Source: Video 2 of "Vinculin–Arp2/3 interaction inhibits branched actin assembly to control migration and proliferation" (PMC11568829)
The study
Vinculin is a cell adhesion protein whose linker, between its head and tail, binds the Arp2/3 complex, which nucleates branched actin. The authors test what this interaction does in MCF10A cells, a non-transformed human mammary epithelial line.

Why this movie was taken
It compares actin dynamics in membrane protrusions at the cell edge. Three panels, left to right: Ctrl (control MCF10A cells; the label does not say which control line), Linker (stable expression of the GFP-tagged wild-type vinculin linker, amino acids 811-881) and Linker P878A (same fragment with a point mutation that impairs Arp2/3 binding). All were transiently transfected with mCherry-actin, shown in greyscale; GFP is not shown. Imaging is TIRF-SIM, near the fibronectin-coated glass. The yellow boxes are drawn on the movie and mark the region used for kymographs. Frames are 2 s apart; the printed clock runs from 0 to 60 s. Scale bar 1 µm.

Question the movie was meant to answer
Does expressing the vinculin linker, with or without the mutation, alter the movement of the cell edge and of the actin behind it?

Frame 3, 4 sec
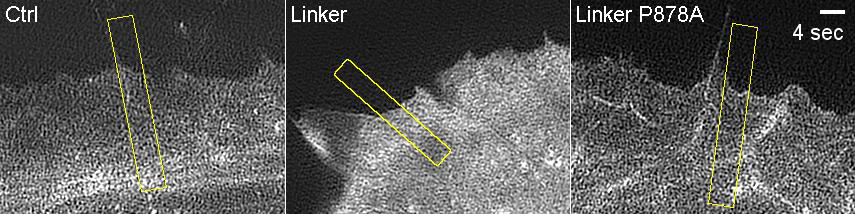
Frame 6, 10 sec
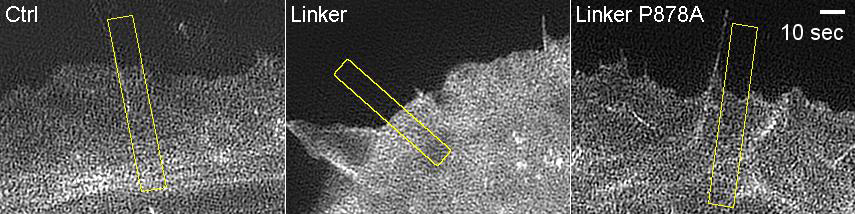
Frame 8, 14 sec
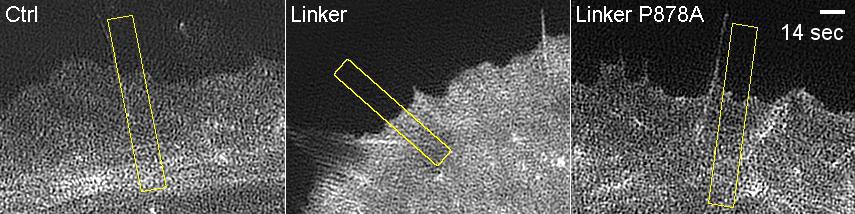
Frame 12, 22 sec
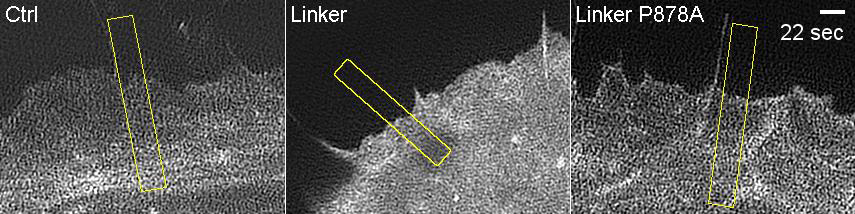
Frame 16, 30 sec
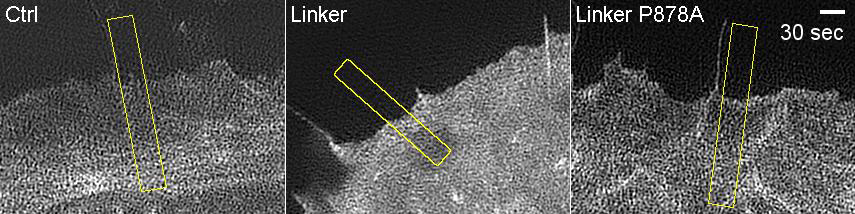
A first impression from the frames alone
A folding edge seems to leave an actin arc behind: the bright band passes from the lower rib to the opposite border of the sheet, then moves inward. Seen: the lower rib is brightest to frame 6. In frames 7-8 it breaks up while the opposite, upper border of the sheet brightens next to the cell body. A bright strip continuous with that upper border then lies inside the margin (frames 9-11) and moves deeper, while new actin-filled margin appears outside it (frames 10-14). This revises my earlier notes, which called the strip a surviving part of the rib; it looks more like the former upper edge. Established: in other cells, transverse arcs can form from lamellipodial actin when the edge retracts. Inference: one collapse may show an edge turning into an arc within about 10 s, with protrusion restarting in front of it. That could also explain fast inward actin motion near the linker kymograph, which would then not be steady retrograde flow.

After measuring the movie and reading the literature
A collapsing cell edge becomes an inward-moving actin band
In one collapse in one cell, the bright upper border of a thin side flap is carried about 1.5 micrometres into the cell as a fading actin band while the edge next to it stays nearly still, which resembles the known conversion of edge actin into arcs but could also be a fold.

In one Linker cell, a thin side lobe with two bright borders collapses once. The question is what becomes of the borders. Mechanism cannot be tested here: there is no myosin label, no axial view and no raw data, and the one available test of embedding came out against it, because actin texture just ahead of the strip does not move with it.

What is seen supports the first reader's description. In frames 6-9 the rib (y 171-180) and the upper band (y 131-146) coexist and stay unmerged in one kymograph. The strip continues the upper border: at x 365 the ridge follows the retreating edge until frame 7, then goes on to y 167 by frame 12 while the edge stays at y 132-139. It moves at 102-134 nm/s over x 365-385, then slows to 34-52 nm/s and fades. Contrast peaks at frames 10-11 while the lobe's area falls to a third. Among bands moving at 80-150 nm/s, it scored highest of all panels searched; among slower bands it did not stand out.

Two details change. The strip's right end appears already about 0.4-1.5 µm inside the margin, so only the left part was a free edge. The "new margin" is mainly a gap opening behind a near-stationary edge; outward advance starts between frames 12 and 18.

The likeliest reading is ordinary: border actin is gathered up and carried inward while the front refills. A fold or ruffle remains a real rival.

The full fast sequence occurs in 1 of 6 actin panels. A slower arc moves in at 23-35 nm/s in the KO panel of Video 4, and P878A has a thin fading bundle inside its margin, while KI has none apart from its base bundle. This pattern speaks against a genotype link.

The suggestion that this event accounts for the fast Linker flow is not supported: the strip only touches the corner of the kymograph box, and the flow line in Fig 1I appears later, if kymograph and movie share a start.

In the parts read, the paper does not describe this event. Edge bundles becoming inward-moving arcs are known; the nearest paper opened shows it for filopodia in B16F1 cells. The probable closest paper could not be opened. This is one well-resolved example of a known kind.

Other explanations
1. Membrane fold or backward-moving ruffle over or under the margin (about 28%). For: dim, soft-edged lobe in TIRF; strip runs inside an existing margin at its right end; it outruns the texture ahead. Against: slows to flow-like speed. TIRF-SIM cannot separate layers. The first reader's "folding edge" is not itself shown.
2. Lateral filopodium or border bundle swept in (about 9%). For: a filopodium-like projection at the strip's left end, frames 10-15; the KO arc joins a filopodium. Against: a gap separates projection and strip from frame 11; the border was a sheet edge.
3. Surviving lower rib (under 2%): two simultaneous tracks exclude it.
4. SIM or frame artefact (under 2%): smooth track over more than 5 frames, top fast-band score of the panels searched.
5. Side claim that the event explains fast flow near the Linker kymograph: not supported. The strip ends near x 405, touching only the box's lower-left border; the box-centre kymograph lacks a comparable band. The flow line in Fig 1I runs at roughly 39-75 s, later than 10-26 s, but this assumes a shared time zero, and edge displacements in kymograph and movie match only loosely.

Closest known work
Nearest opened: PMC2910478 (selected passages). In B16F1 cells lateral filopodia merge, acquire myosin II and become actin arcs that move into the cell body as the cell advances. Same: a peripheral bundle becomes an inward-moving arc. Differs: filopodia rather than a sheet border, minutes rather than about 10 s, myosin shown. Left as new: one fast example starting from the border of a collapsing lobe in MCF10A, no new principle.
PMC8553091 (opened, passages): model of arc-like bundles; cites microspike collapse into arcs and fibroblast lamellipodium buckling. Simulation with a stationary edge.
PMC2535565 (opened, passages): ruffling, withdrawal and regrowth of lamellipodia at new adhesions; cites transverse arcs from lamellipodial actin. No single border followed into an arc in the passages read.
PMC3718327 (review, opened): transverse arcs assemble from lamellipodial bundles.
Not readable: PMC3646481 (Burnette et al. 2011, on actin arcs in leading-edge advance), probably the closest, known only from title and recall; PMC2063839 (Hotulainen & Lappalainen 2006).

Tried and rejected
Cross-correlation flow: one-frame peaks gave 85-100 nm/s in the corner window, but two-frame lags often failed to double, so only the box and ahead-of-strip windows were roughly consistent, and even the box varied. Still windows gave 0. Brightest-pixel tracking jumped to deep spots before frame 7 and after frame 15. The tracker is unreliable at x=403 before frame 15. A first arc search without a depth limit was swamped by filopodia and base bundles; the depth-limited search separates fast bands only. At 20-80 nm/s the strip region does not stand out: 0.189-0.254, against 0.213-0.250 in P878A and 0.274-0.318 in KI. KO edges clip at y=85 late on, so late gaps there are lower bounds. A genotype link, raised in my first draft because P878A had not been searched, is withdrawn. V1, V3 and V5-V7 are phase contrast; not opened.

